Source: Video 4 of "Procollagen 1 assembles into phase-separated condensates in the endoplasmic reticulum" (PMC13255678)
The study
The authors ask how cells that make a lot of type I procollagen organise this large protein inside the endoplasmic reticulum (ER) before export. They mainly use LX-2, an immortalised human hepatic stellate cell line, with fixed-cell staining and live imaging.

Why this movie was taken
It is a drug test on living cells. The cells are understood to be the LX-2 line stably carrying Col1A1-mNeonGreen, a fluorescent collagen I alpha-1 chain under a doxycycline-inducible promoter. Green is this tagged collagen; no other marker is shown. Thapsigargin (1 µM), which depletes ER calcium stores and triggers ER stress, is added; the exact moment of addition relative to the first frame is not stated. Single panel, time-lapse confocal microscopy, one frame every 60 s; the printed clock runs from 00:00 to 15:00 (min:s). Scale bar 5 µm. A white arrowhead marks a place the authors want viewed.

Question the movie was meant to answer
Does the distribution or shape of the tagged collagen signal depend on ER calcium and respond to ER stress, and if so, how and on what time scale?

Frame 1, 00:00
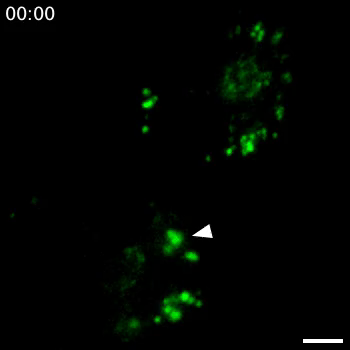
These stellate cells are holding much of their tagged procollagen in discrete concentrated pools rather than spreading it evenly through the ER. In such cells, alpha chains enter the ER lumen, are hydroxylated, disulfide-linked at their C-propeptides and wound into a stiff triple helix roughly 300 nm long, with HSP47, PDI and other chaperones attending, before leaving through ER exit sites for the Golgi. Several steps lean on high luminal calcium: it is needed for C-propeptides to trimerise (PMC6181919), and it stabilises BiP on its substrates (PMC7758071). Thapsigargin blocks the SERCA pump, so calcium leaks out unreplaced, typically within minutes, while the transcriptional stress response takes longer.

Here Col1A1-mNeonGreen fills round bodies mostly 0.6 to 1.5 µm across, with clusters reaching about 3 µm; the one at the arrowhead has lobes, as if several units touch or have merged. They are far larger than a typical COPII vesicle. A fainter, mesh-like signal in the upper group probably is collagen dispersed in ER. In untreated cells of the same study, such bodies fuse, split and partly refill after bleaching within minutes, and mostly lie apart from lysosomes. That favours fluid ER pools over degradative organelles, although no compartment marker is present here. Since the time of drug addition is unknown, this may not be a truly untreated state.

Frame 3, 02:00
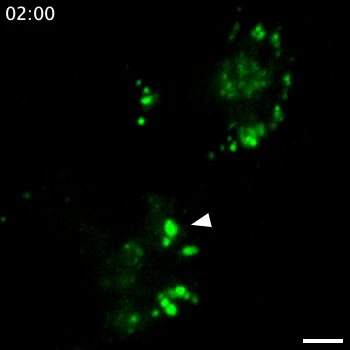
The tagged procollagen stays in its pools over these two minutes, but the pool at the arrowhead changes shape. Its broad, lobed outline tightens into a compact oval with a smaller round unit against its lower end, passing through an intermediate form at 01:00. Such rounding would fit soft, liquid-like material relaxing under surface tension, and untreated cells in the same study round and fuse their pools within a minute, so this step needs no drug effect. A membrane-bound cisterna turning or shifting in depth could look the same. Most round bodies persist in both groups, only slightly fewer than at 00:00, so there is no general dissolution yet.

The dispersed Col1A1-mNeonGreen around the lower pools and in the upper mesh looks stronger, but so do the pools and the small outlying spots. Collagen leaving pools should brighten the surroundings at the pools' expense. A rise shared by everything more probably reflects display or focus, so it is not evidence of release by thapsigargin.

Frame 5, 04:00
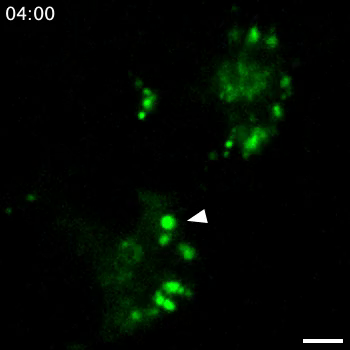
The pool at the arrowhead finishes rounding into a nearly circular body about 1.75 µm across, and a dimmer gap now sets it apart from the smaller unit below. That is what surface tension would do to fluid contents, but rounding of a swollen membrane compartment still fits. Elsewhere the stored procollagen begins to lose its compact form. The pool beside it goes from oval to rounder to two-lobed, spreading from about 1.3 to 1.8 µm² while its peak falls. The separate beads of the large upper cluster blur at 03:00 and regather as one irregular mass, and distinct round bodies drop from about 33 to 25 across both groups.

This softening could be an early effect of low luminal calcium on the contacts that hold pools together, or merging and a small change of focus. The dispersed Col1A1-mNeonGreen keeps rising into a veil with a visible edge, but both groups and the outlying spots brighten together, so the veil does not by itself show procollagen leaving pools. Outlying spots and pools also shift slightly inward, so cell contraction could contribute.

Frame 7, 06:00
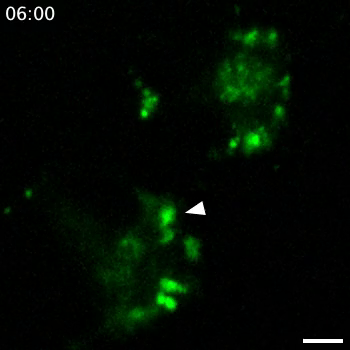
Procollagen pools lose compactness across both groups in these two minutes, the fastest such change so far. Distinct round bodies fall from about 25 to 10, mostly by 05:00. The pool at the arrowhead stretches toward its smaller neighbour at 05:00. By 06:00 its core is still bright but its edges are frayed, and a faint bridge joins it to the neighbour, now comma-shaped. The pool beside it spreads further, its area nearly doubling to about 3.3 µm² as its peak falls by a third, and the main body of the isolated pool flattens into a broader, dimmer patch at 05:00.

Falling luminal calcium could weaken the contacts among procollagen and its chaperones, letting material spread into connected ER; in other cells, BiP releases substrates within minutes of calcium loss (PMC7758071). Pulling or remodelling of membrane would also fit. Whole-field defocus is a poor explanation, because the small outlying spots stay as tight as before. The response is uneven: the bright pair lower in the same cell stays dense, and the large upper cluster keeps a concentrated core within a dimmer halo.

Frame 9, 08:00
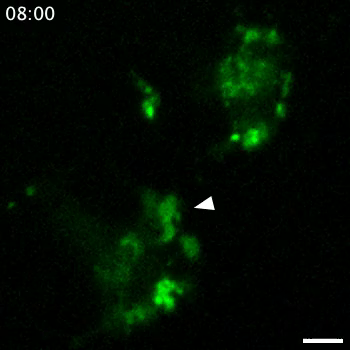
The pool at the arrowhead is now coming apart. Its bright core stretches and weakens at 07:00 and is gone by 08:00, leaving a broader, nearly even, ragged patch continuous with the comma-shaped neighbour. Its half-maximum area grows nearly threefold, from about 2.6 to 7.3 µm², while this region keeps about a fifth of the cell's signal. That balance is good support for procollagen spreading locally into adjoining ER rather than being lost. Low luminal calcium probably loosens the chaperone and propeptide contacts that held it together, although a flattening compartment could look similar.

It is not alone. The pool beside it is now a weak patch of almost 4 µm², and the top pools of the upper group dim and broaden. Other material gathers instead: the dense pair lower in the same cell draws into one bright, knobbly mass that does not round up, and the isolated pool's lower bead joins its broadened body. In the upper group, the large cluster's core stays bright and the small body beside it stays compact. Pools therefore seem to differ in stability or in how far they have responded.

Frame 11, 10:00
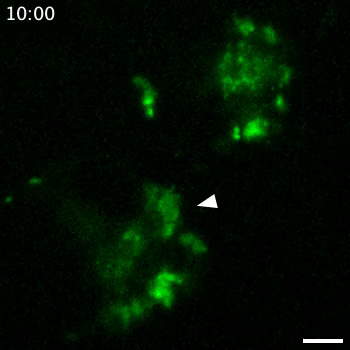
The procollagen at the arrowhead stays dispersed. The patch does not regather a bright core, and by 10:00 the comma-shaped neighbour has largely blended into it, leaving only a slightly brighter lower end. Unlike the brief rounding at 04:00, this loosened state has now lasted about two minutes, so a passing tilt out of focus is less likely. Bleaching alone is also unlikely, because other pools stay bright and this region keeps its share of the cell's signal.

The pool below the patch is dispersed as well: it now covers about 4.6 µm², over four times its area at 00:00, at less than half its first peak, and it draws out from an oval into a two-lobed strip. The top pools of the upper group also remain broad and dim. Other pools change outline while staying dense. The small body in the upper group becomes a short two-part rod, the isolated pool a segmented chain, and the lower mass turns angular with a side arm, while the large upper cluster broadens at undiminished brightness. Low calcium may weaken the cohesion that kept pools round, but membrane tubules or motor pulling could also draw them out.

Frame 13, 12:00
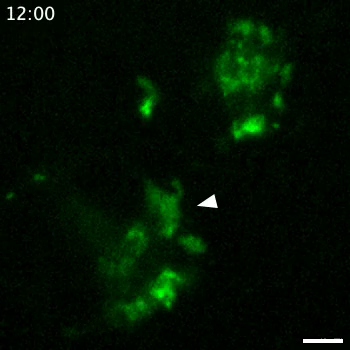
The procollagen released at the arrowhead now outlines what could be ER itself. A small knob rises from the patch at 11:00 and becomes a thin, curved arm by 12:00, while the body stays smooth and forked, with a brighter lower end. A membrane sheet with a tubule attached would look like this and fits spread through connected lumen. The arm alone does not exclude a fluid body, since pools in untreated cells of the same study also stretch for seconds before rounding up, and there is no ER marker. The compact core has now been absent for about four minutes, so loss of this pool looks lasting within this movie.

The pool below the patch shortens from a strip to an oval but stays broad and dim. Elsewhere, dense material persists and even consolidates. In the upper group the gap between the small rod and the large cluster closes between 11:00 and 12:00, by contact or fusion, and the isolated pool's two beads become one bright end with a dim tail. Part of the elongation seen at 10:00 was therefore reversible. If calcium loss drives dispersal, pools differ markedly in sensitivity.

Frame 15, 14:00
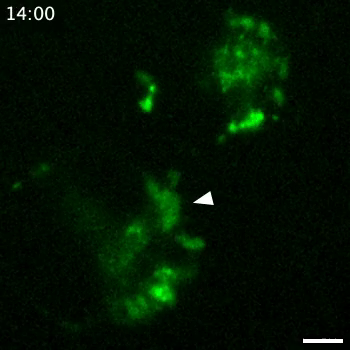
The procollagen at the arrowhead stays dispersed, now without a compact core for about six minutes, with a slightly brighter lower end still visible at 14:00. The thin arm becomes a short, blunt knob while the other prong of the fork remains. Such retraction could be fluid material pulled back or an ER tubule shortening, so the patch's lasting forked outline is the better hint of collagen filling remodelling ER.

Dense pools keep changing shape. The large upper cluster, joined with the small rod, stretches into a narrow, beaded strip about 4.7 µm long, with faint spots beyond both ends. The spots lie nearly in line with the strip, so all may occupy one tubule, but no pinching-off is visible. The isolated pool regains its second bead, and the lower mass resolves into a bright, rounder core beside a dimmer lobe. The pool below the patch begins to narrow and brighten a little after staying spread since about 06:00. Few round bodies remain in either group, so the loss of compact shape is general and lasting here, while dispersal itself remains uneven.

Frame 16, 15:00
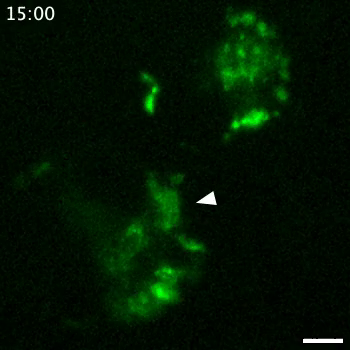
The procollagen at the arrowhead ends the movie dispersed, about seven minutes after its compact core disappeared. The forked patch stays broad and fairly even with a slightly brighter lower end, and its knob now looks nearly separate, either because a thin connection has broken or because it has left focus.

Dense pools elsewhere persist. The large upper cluster keeps its strip form and the isolated pool's lower bead lengthens into a rod. The pool below the patch partly regathers: it narrows to a slender rod of about 1.7 µm², half its area a minute earlier, with a brighter peak, so its dispersal was reversible and ER shape may help set how dense it looks. In the lower cell, two bodies show dimmer centres, which could mean ER folded around another organelle or collagen lining a swollen compartment.

Across both groups, round bodies have given way to patches, strips and irregular masses, mostly between 03:00 and 06:00, with the arrowhead pool dispersing between 05:00 and 08:00. This is probably too fast for a transcriptional stress response and fits falling luminal calcium better. Without a vehicle control or known drug-addition time, calcium dependence is suggested rather than shown.

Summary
Stellate cells load procollagen chains into the ER, where calcium-binding chaperones and the chains' own C-propeptides support folding and trimer assembly before export. At 00:00 much of the tagged collagen sits in discrete round pools, with the rest in fainter, probably ER, signal. The arrowhead pool rounds into a nearly circular body of about 1.75 µm by 04:00, frays by 06:00, and has lost its dense core by 08:00. Its collagen then occupies a broad, forked patch, possibly an ER sheet, through 15:00. This region keeps about a fifth of the cell's signal from 04:00 on, so the collagen spreads rather than disappears. The loss of compact shape is general: distinct round bodies fall from about 39 at 00:00 to 25 at 04:00, 10 at 06:00 and 6 to 8 late on, in both groups. The pool beside the arrowhead pool also disperses, spreading about fourfold by 09:00–10:00, then narrows to a denser rod at 15:00. The lower bodies gather into an irregular mass, and the large upper cluster becomes a strip. Loss of calcium-dependent cohesion would explain this, but membrane remodelling could contribute.

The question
The movie answers partly. Collagen distribution and shape change within minutes: the compact arrowhead body at 04:00 is dispersed at 08:00 and stays so to 15:00, and round bodies are lost across both groups, mostly between 03:00 and 06:00. Some large pools change shape but remain dense. Untreated cells filmed in the same study for one to nearly three minutes keep round pools while these fuse and split, so early rounding is ordinary behaviour and loss of roundness is not seen there; those movies are shorter, so they are not a full control. The speed fits falling ER calcium better than a transcriptional stress response; BiP leaves substrates within minutes of calcium loss (PMC7758071), and C-propeptides need calcium to trimerise (PMC6181919). Neither calcium nor stress was measured, drug-addition time is unknown and no vehicle control is shown. Both groups and the background brighten together over the movie, so the apparent rise in dispersed collagen, especially before 04:00, is not evidence; lost cores and spreading areas are. Defocus is less likely because outlying spots stay sharp through 07:00. Calcium dependence is supported, not proven.

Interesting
1. The arrowhead pool rounds before it disperses. Rounding and fusion also occur in untreated cells, so this may be ordinary fluid behaviour that calcium loss then interrupts, or its compartment may swell. The sequence is clear, the cause uncertain, with one example. Faster imaging in three dimensions with an ER membrane marker, plus photobleaching recovery at each stage, would separate these.

2. Pools differ in stability and reversibility within one cell: the arrowhead pool stays dispersed, its neighbour disperses and partly regathers, and the lower mass stays dense. They could differ in age, chaperone content or compartment, or in local calcium loss. I am fairly confident of the difference, not its cause. An ER calcium sensor imaged with collagen, followed by HSP47 staining of the same pools, would test this; washout of a reversible SERCA blocker would show whether pools re-form.

3. Collagen borders dim centres in the lower cell, in one arc already present at 00:00, so not caused by later changes, and in a second body at 15:00. ER may wrap another organelle, or collagen may line a swollen compartment. Confidence is low; correlative electron microscopy and organelle markers would decide.

